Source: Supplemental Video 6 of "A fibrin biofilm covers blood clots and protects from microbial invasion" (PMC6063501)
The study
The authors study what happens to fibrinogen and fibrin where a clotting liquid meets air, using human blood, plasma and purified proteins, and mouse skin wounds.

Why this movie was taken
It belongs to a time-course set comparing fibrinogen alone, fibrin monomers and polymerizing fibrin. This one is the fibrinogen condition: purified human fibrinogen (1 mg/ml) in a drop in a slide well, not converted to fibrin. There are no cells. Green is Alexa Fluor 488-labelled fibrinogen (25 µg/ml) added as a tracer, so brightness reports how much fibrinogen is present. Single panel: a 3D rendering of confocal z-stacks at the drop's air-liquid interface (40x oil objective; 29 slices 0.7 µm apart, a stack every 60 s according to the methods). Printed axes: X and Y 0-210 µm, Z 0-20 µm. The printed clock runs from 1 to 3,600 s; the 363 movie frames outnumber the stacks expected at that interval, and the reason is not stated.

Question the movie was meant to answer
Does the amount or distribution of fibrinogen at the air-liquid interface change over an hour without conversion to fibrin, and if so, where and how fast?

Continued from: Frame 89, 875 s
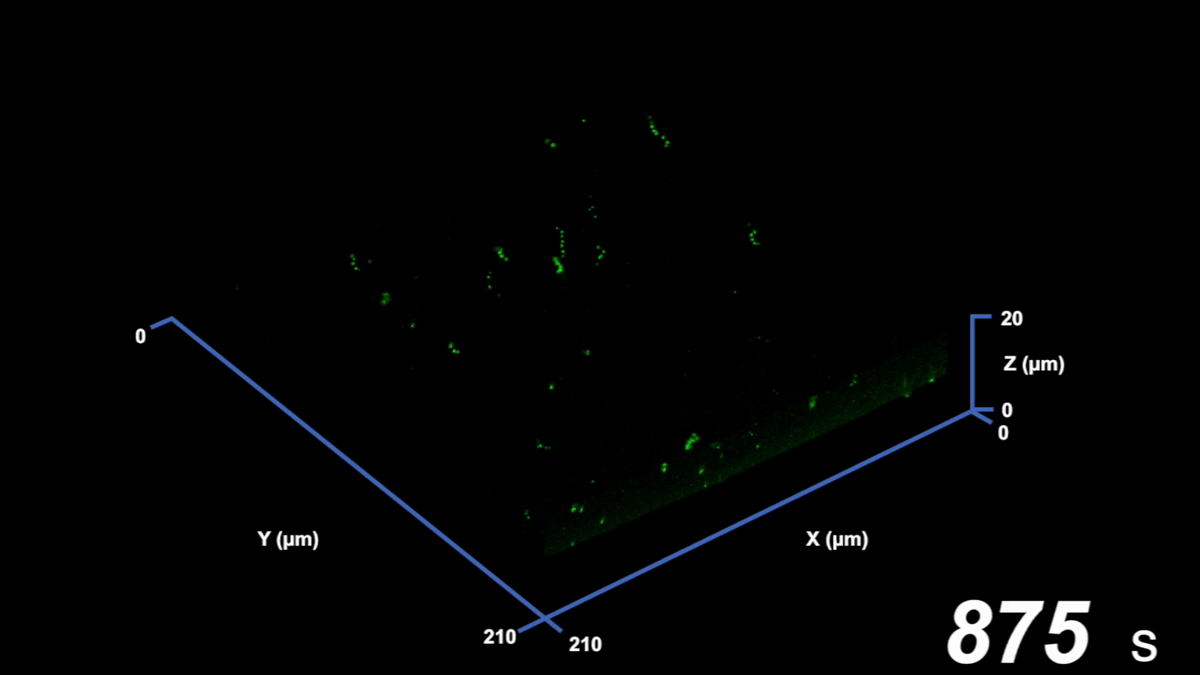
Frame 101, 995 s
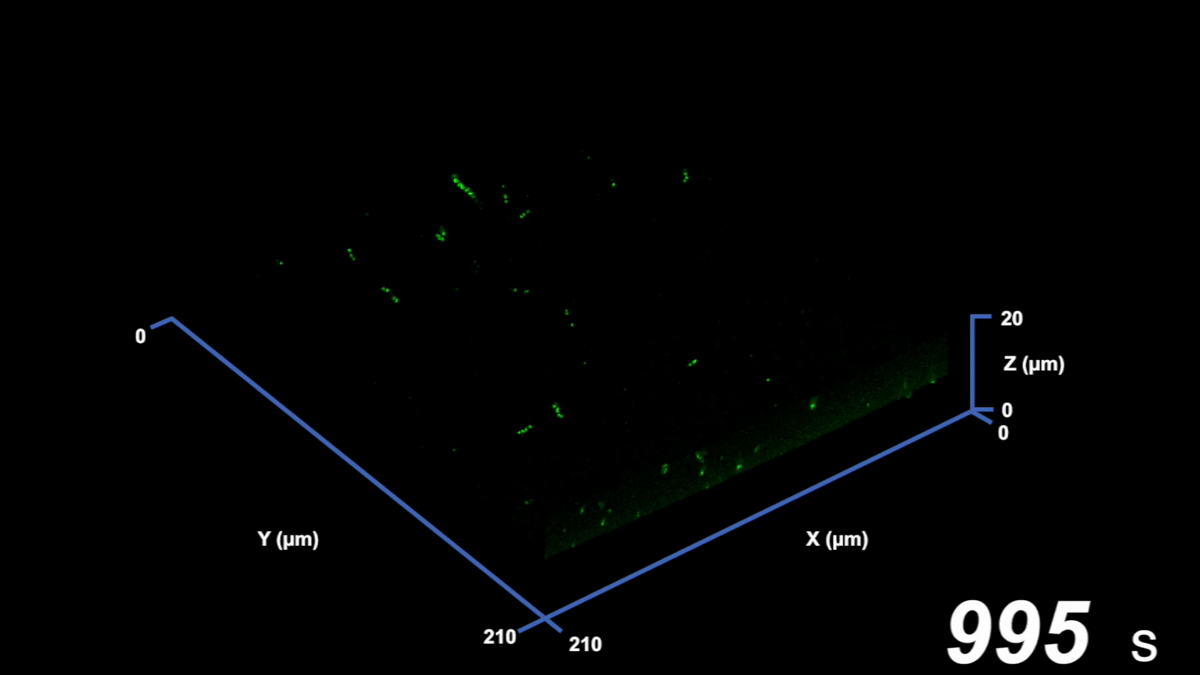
Fibrinogen remains mainly a mobile suspension with a small population of aggregates held at the boundary. The one new stack, in place by 955 s, again rescatters those in the body of the drop. The bright cluster beside the band at 875 s is gone, so it was probably passing through, or broke apart, rather than being stably captured. Drift near the boundary is evidently not enough for retention.

Several older aggregates along the band keep their spacing and move by no more than about 1 µm, including the possible second arrival, now dimmer. A compact bright aggregate now sits at the band's lower edge, a candidate for another capture, though one stack cannot show that it is held.

The band is marginally more continuous, but so slight a change could still reflect the boundary's position rather than fibrinogen enrichment. New stacks seem to appear about every 80 s on the printed clock, so gradual accumulation is only coarsely sampled. After nearly 17 minutes, no sheet spans the field and no fibres have formed.

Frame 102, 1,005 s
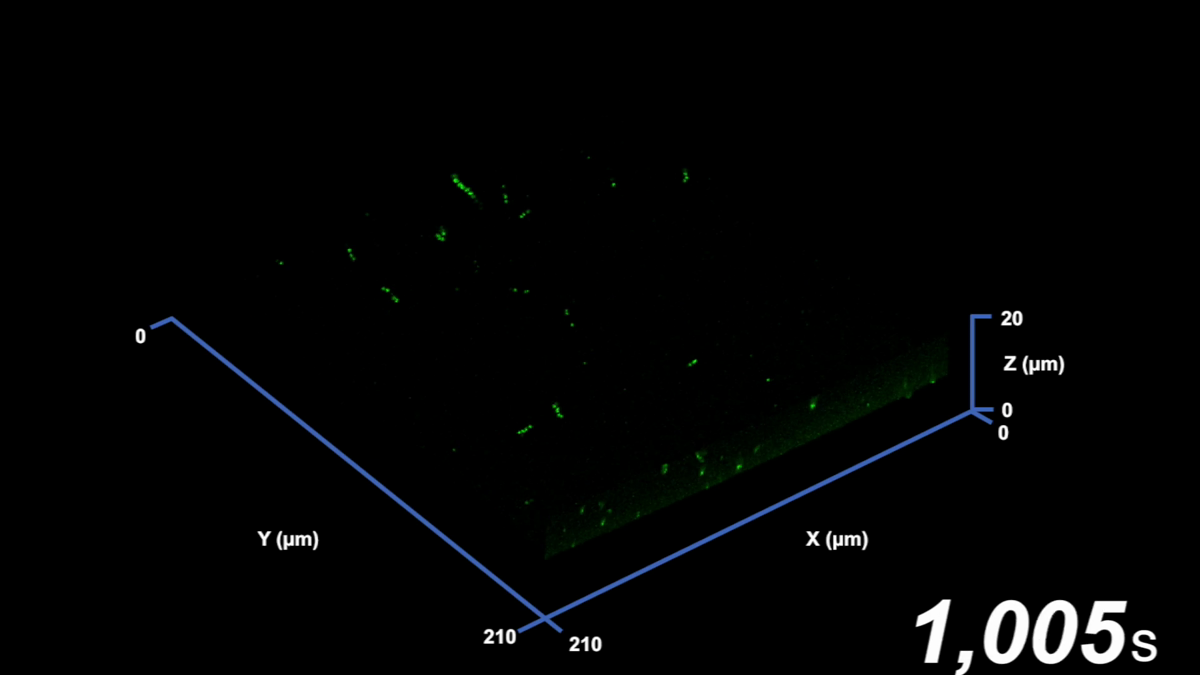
Fibrinogen shows no visible change over these 10 s: the aggregates in the body of the drop, those along the band and the band's faint speckle all keep the same places and brightness. Because the mobile aggregates have rescattered with every new stack so far, this is almost certainly the stack in place since 955 s, still on display, and not a suspension that has come to rest.

The interval therefore adds no evidence for or against enrichment at the boundary, and it cannot test whether the compact aggregate at the band's lower edge is really held. In the drop, fibrinogen was probably still diffusing and exchanging with the surface, unsampled. If the roughly 80 s rhythm holds, the next stack should appear near 1,035 s. Still no sheet or fibres are visible.

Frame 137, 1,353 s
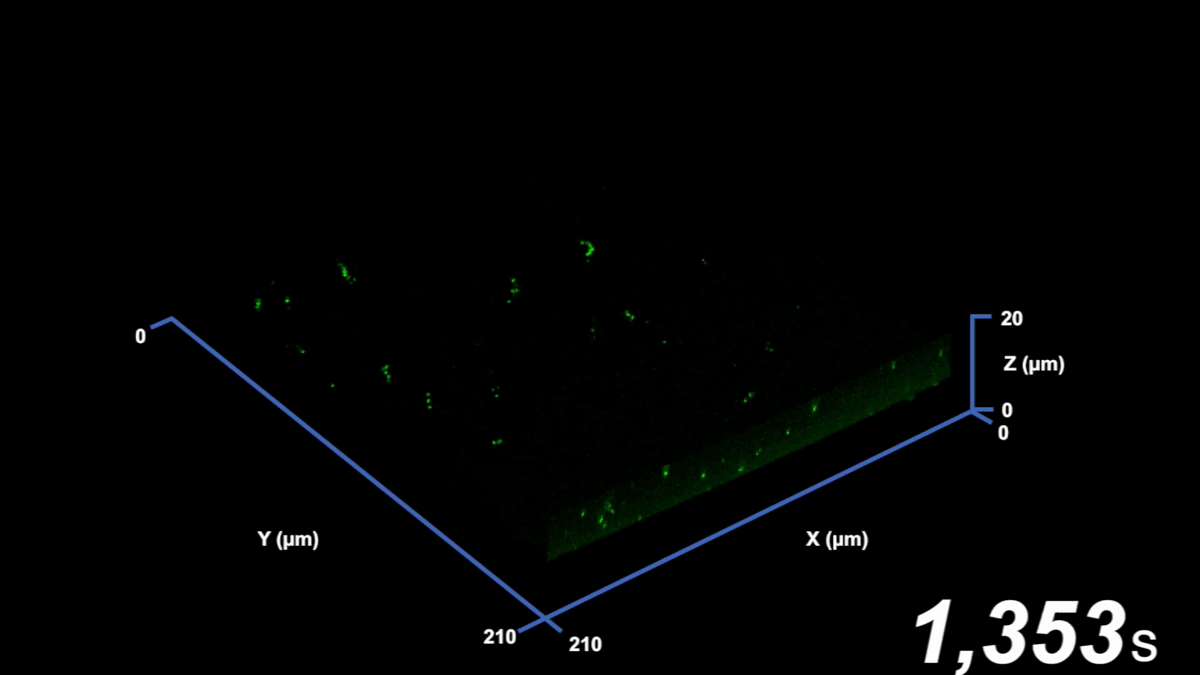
Fibrinogen is now probably enriching slowly at the boundary. The band's diffuse signal is about half as strong again as at 1,005 s and more even along its length, although it has moved by only about 1 µm and is little wider. A boundary simply sliding into the volume would explain this less well than before, but a change in tilt, focus depth or optical path still could. Diffusion should fill a monolayer within seconds, so a gain over minutes would suggest slow multilayer build-up or evaporation concentrating protein near the surface.

Capture is better supported: the compact aggregate at the band's lower edge stays through all five new stacks, as do several older ones, while the mobile aggregates rescatter each time. Two aggregates newly seen on the band near one end may be arrivals, but appear in a single stack.

Signal is no longer strictly confined to the band. A haze barely above the display limit now reaches roughly 40 µm into the adjoining field, fading with distance, so enrichment may extend beyond the band itself. The roughly 80 s stack rhythm holds, and after 22 minutes no fibres or dense sheet are visible.

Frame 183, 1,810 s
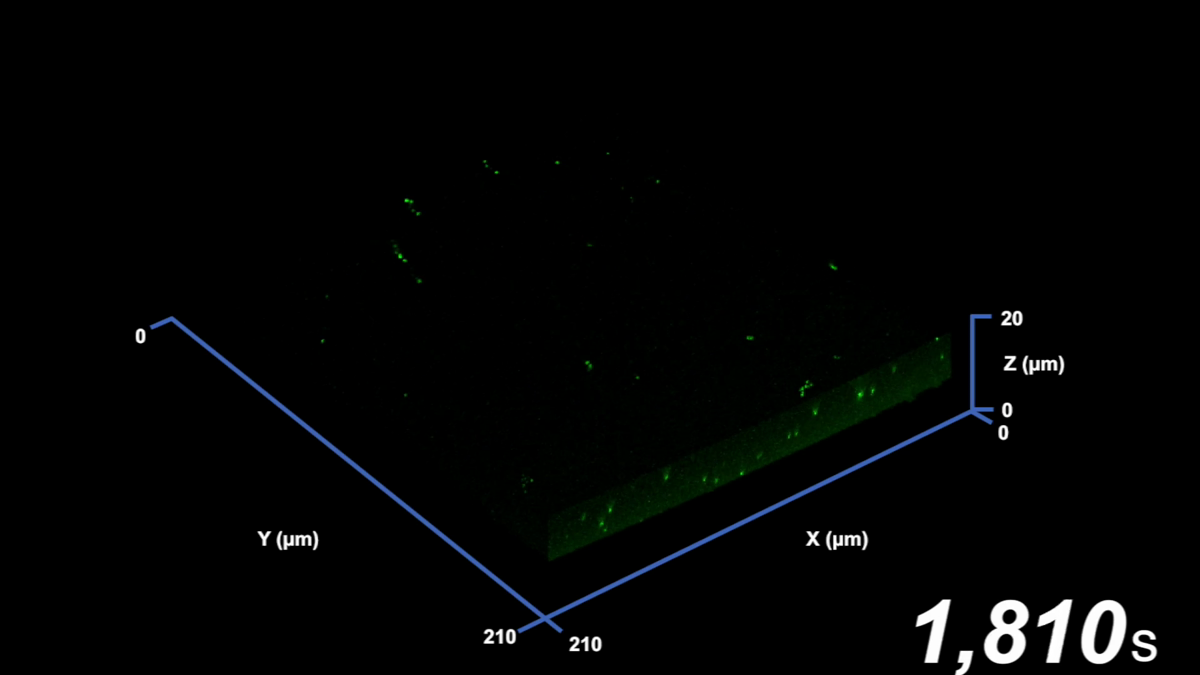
Fibrinogen aggregates are accumulating at the boundary, and the diffuse layer there is probably enriching slowly as well. A bright pair, absent from the band at 1,353 s, settles by about 1,590 s and keeps its spacing through the later stacks, so capture is likely. Other small aggregates join older ones elsewhere along the band, so about 16 bright ones are now held, against about nine at 478 s, while those in the body of the drop rescatter with every new stack.

The band's diffuse signal is about a third stronger and more even, although its long-held aggregates have moved by only about 1 µm or less. With the boundary nearly stationary, enrichment now explains the gain better than boundary drift, though its upper edge reaches slightly farther at one end and a tilt change could contribute. Adsorbed multilayers or evaporative concentration could both brighten it; this movie cannot separate them.

The very faint haze beside the band has also strengthened and can be followed roughly 60 µm into the field. The captured aggregates remain separate points, without fibres linking them. At 30 minutes, fibrinogen shows gradual accumulation that is strongest at the band, with no dense field-wide sheet.

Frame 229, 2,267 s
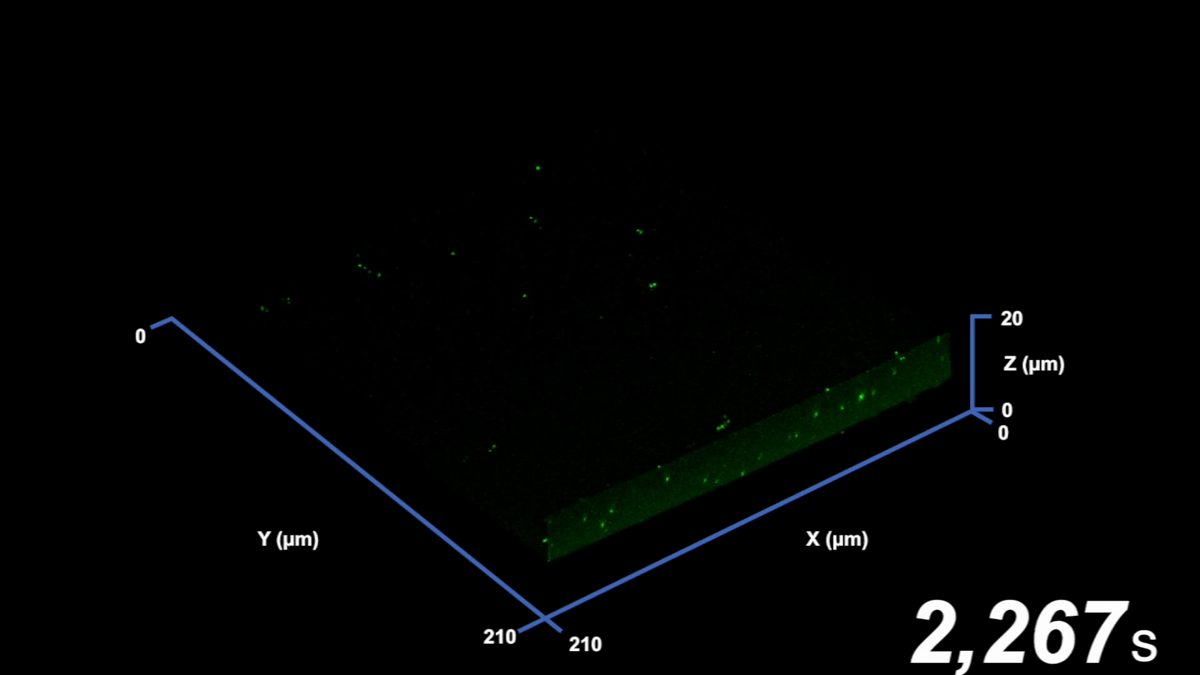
Fibrinogen is still accumulating at the boundary, at about the pace of the preceding interval, so the layer is not yet near a steady state. Over six new stacks the band's diffuse signal rises by about a quarter, an absolute gain as large as that from 1,353 to 1,810 s, while the long-held aggregates move by less than about 1 µm. A moving boundary can hardly explain this. Slow multilayer build-up or evaporation concentrating the protein both could.

The faint haze beside the band grows too and can now be followed roughly 80 µm into the field. It fades with distance, so either enrichment is spreading from the band's side or a shallow gradient is rising past the display limit.

Capture continues. One small aggregate between two older ones appears by about 1,990 s and holds through the later stacks, and one on the upper edge is present in the last two. The bright pair persists unequally, its smaller member fading, perhaps by reorientation or bleaching. Other aggregates on the band's edges appear only in this stack, so they may be passing. Fibrinogen aggregates in the body of the drop still rescatter, so the liquid has not gelled. After nearly 38 minutes, no fibres or dense sheet are visible.

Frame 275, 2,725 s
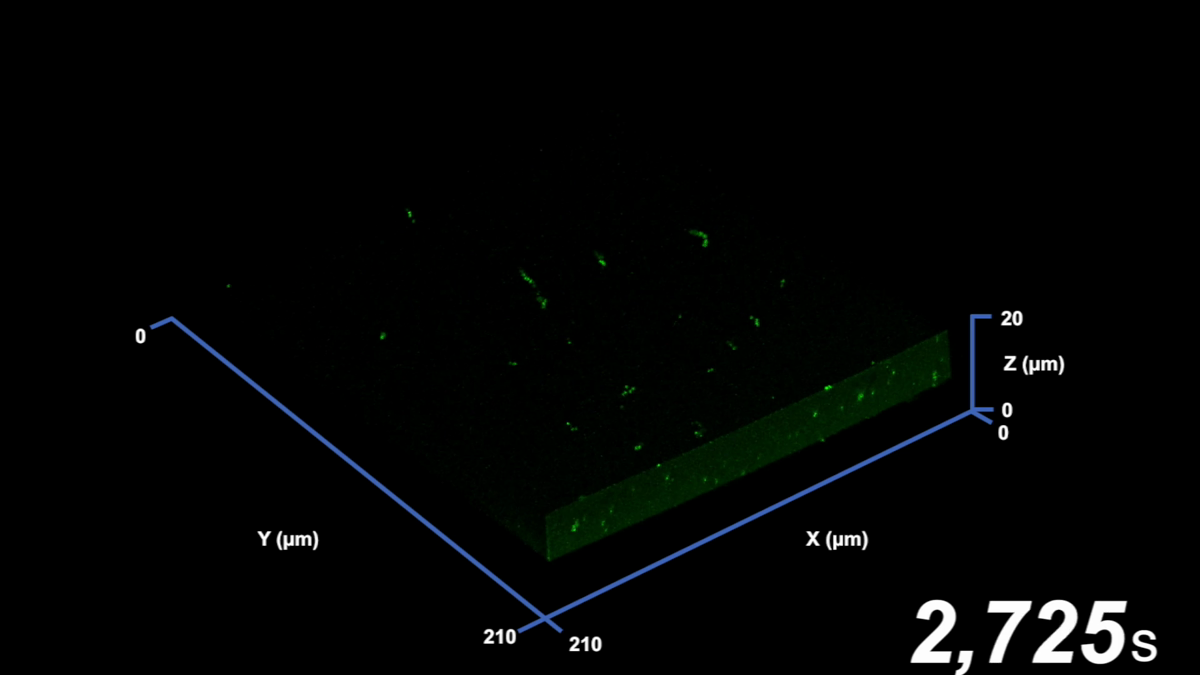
Fibrinogen enrichment in the band is now slowing: its diffuse signal gains under a tenth over six new stacks, after about a quarter in the interval before. The long-held aggregates move by no more than about 1 µm. This is the first sign of a plateau in the band, although bleaching could mask continued addition.

Accumulation has not stopped elsewhere. The faint haze beside the band has strengthened and now reaches roughly half-way across the field, and the band's upper edge begins to show as a brighter rim. Protein may thus still be collecting next to the band, on a surface or dissolved in the liquid.

Attachment is selective. One upper-edge aggregate, present at 2,267 s, stays through the interval and looks larger or brighter in the last two stacks, and a second may have joined it. Another cluster on the band appears around 2,416 s and is gone by the next stack, so not every contact lasts; the new cluster near one end is untested.

In the body of the drop, longer, curved trails are now conspicuous, but aggregates still rescatter at each stack. Motion during scanning, perhaps with local flow or some clumping, fits better than fibres after 45 minutes.

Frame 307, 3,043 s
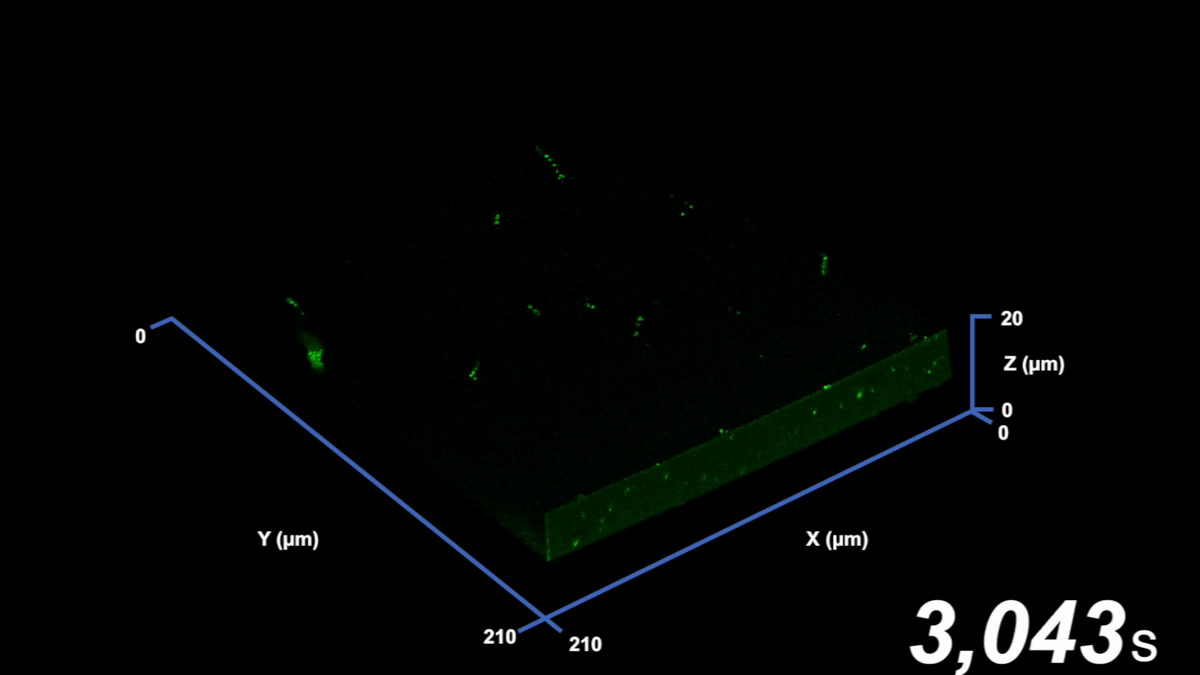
Fibrinogen in the drop appears to be carried by a slow current as well as by diffusion. A large, hazy aggregate, probably a clump, appears far from the band by 2,884 s and can be followed through three stacks. It travels steadily away from the band's side, roughly 20 µm and then 30 µm, or about 0.3 µm/s. Brownian motion should move so large a particle only a few micrometres per stack, in no fixed direction. Evaporation or uneven surface tension could drive the flow. This weakens my suggestion at 865 s that a current runs toward the band, though flow may differ with depth.

The band itself is on a plateau: its diffuse signal and long-held aggregates barely change over four new stacks. The faint haze beyond it does not share this. It keeps strengthening and can now be followed roughly 150 µm into the field, while the band's upper rim sharpens, so fibrinogen is still collecting or concentrating there.

The cluster left untested at 2,725 s is gone by 2,834 s, and most of another seen near that end disperses too, but one small aggregate there holds through three stacks, so occasional capture continues. After almost 51 minutes, no fibres or dense sheet are visible.

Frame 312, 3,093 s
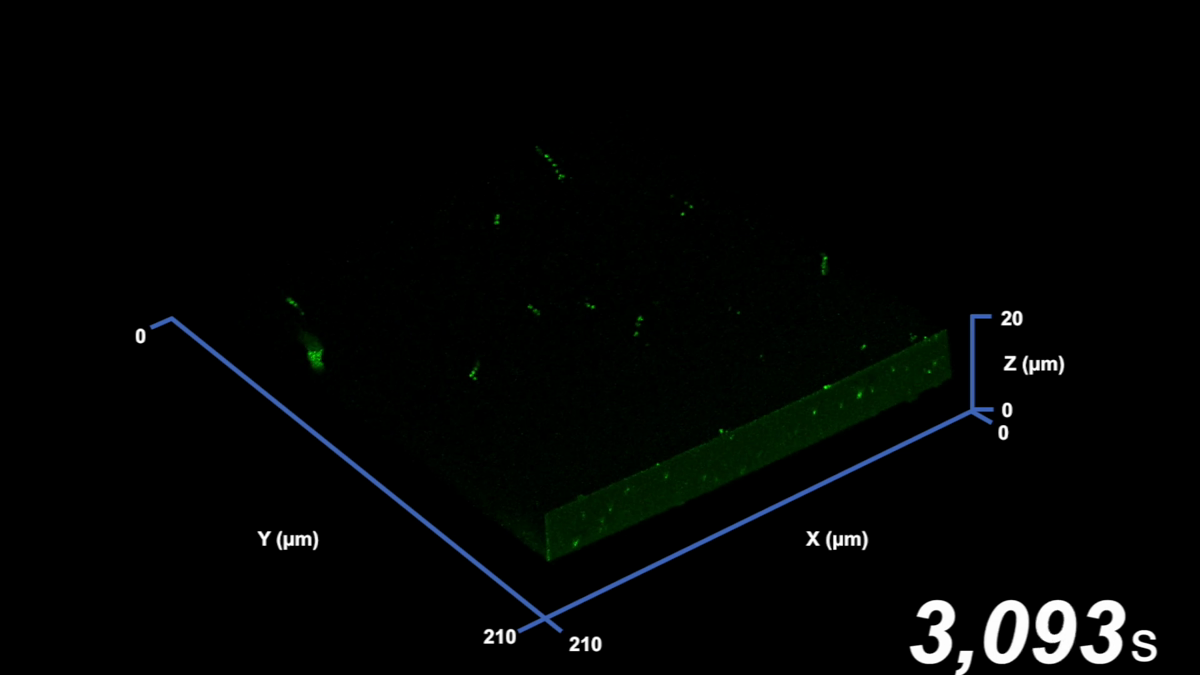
Fibrinogen shows no visible change from 3,043 to 3,093 s, and this again is almost certainly one stack held on display rather than a drop that has come to rest. The large clump gives the clearest test: at the roughly 0.3 µm/s it had been travelling, it should have moved about 15 µm in these 50 s, yet it keeps exactly the same place and hazy outline, as do the mobile aggregates and their beaded trails. Sudden gelling without thrombin is not expected and would be unlikely to freeze every detail at once.

The unchanged band and its retained aggregates therefore add no new support for the plateau there, the unchanged haze does not show that its growth has stopped, and the current can be neither confirmed nor timed here. On the usual rhythm, a new stack is due by about 3,120 s. If the flow persists, the clump, already near the edge of the volume, should have moved on or left it. Still no fibres are visible.

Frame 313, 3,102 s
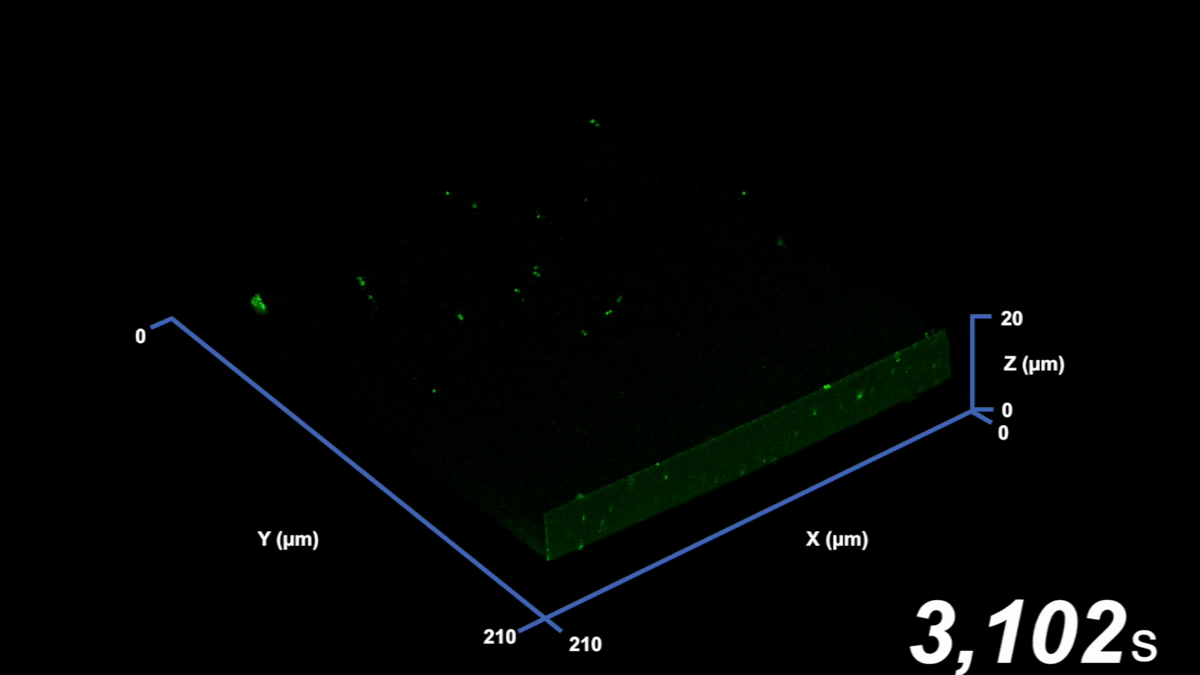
Fibrinogen in the drop is still carried by the slow current I suggested at 3,043 s, which now passes a test. A new stack has appeared on schedule, and a large clump, probably the same one, lies about 30 µm farther along its earlier path, away from the band. Over an 80 s stack interval that is roughly 0.4 µm/s, close to its earlier pace and far more directed than Brownian motion would allow. It looks more compact, perhaps from rotation or a change in depth rather than real shrinkage.

The smaller free aggregates rescatter, confirming that the preceding stillness was a held stack. The long beaded trails are gone, which fits movement during scanning rather than growing fibres.

At the boundary, long-held aggregates keep their spacing and the band's diffuse signal is essentially unchanged, consistent with its plateau. Aggregates near one end disappear and a small cluster appears on the upper edge, so contacts still come and go. The haze across the adjoining field is still faint and unstructured after almost 52 minutes; it shows no step change in this single stack.

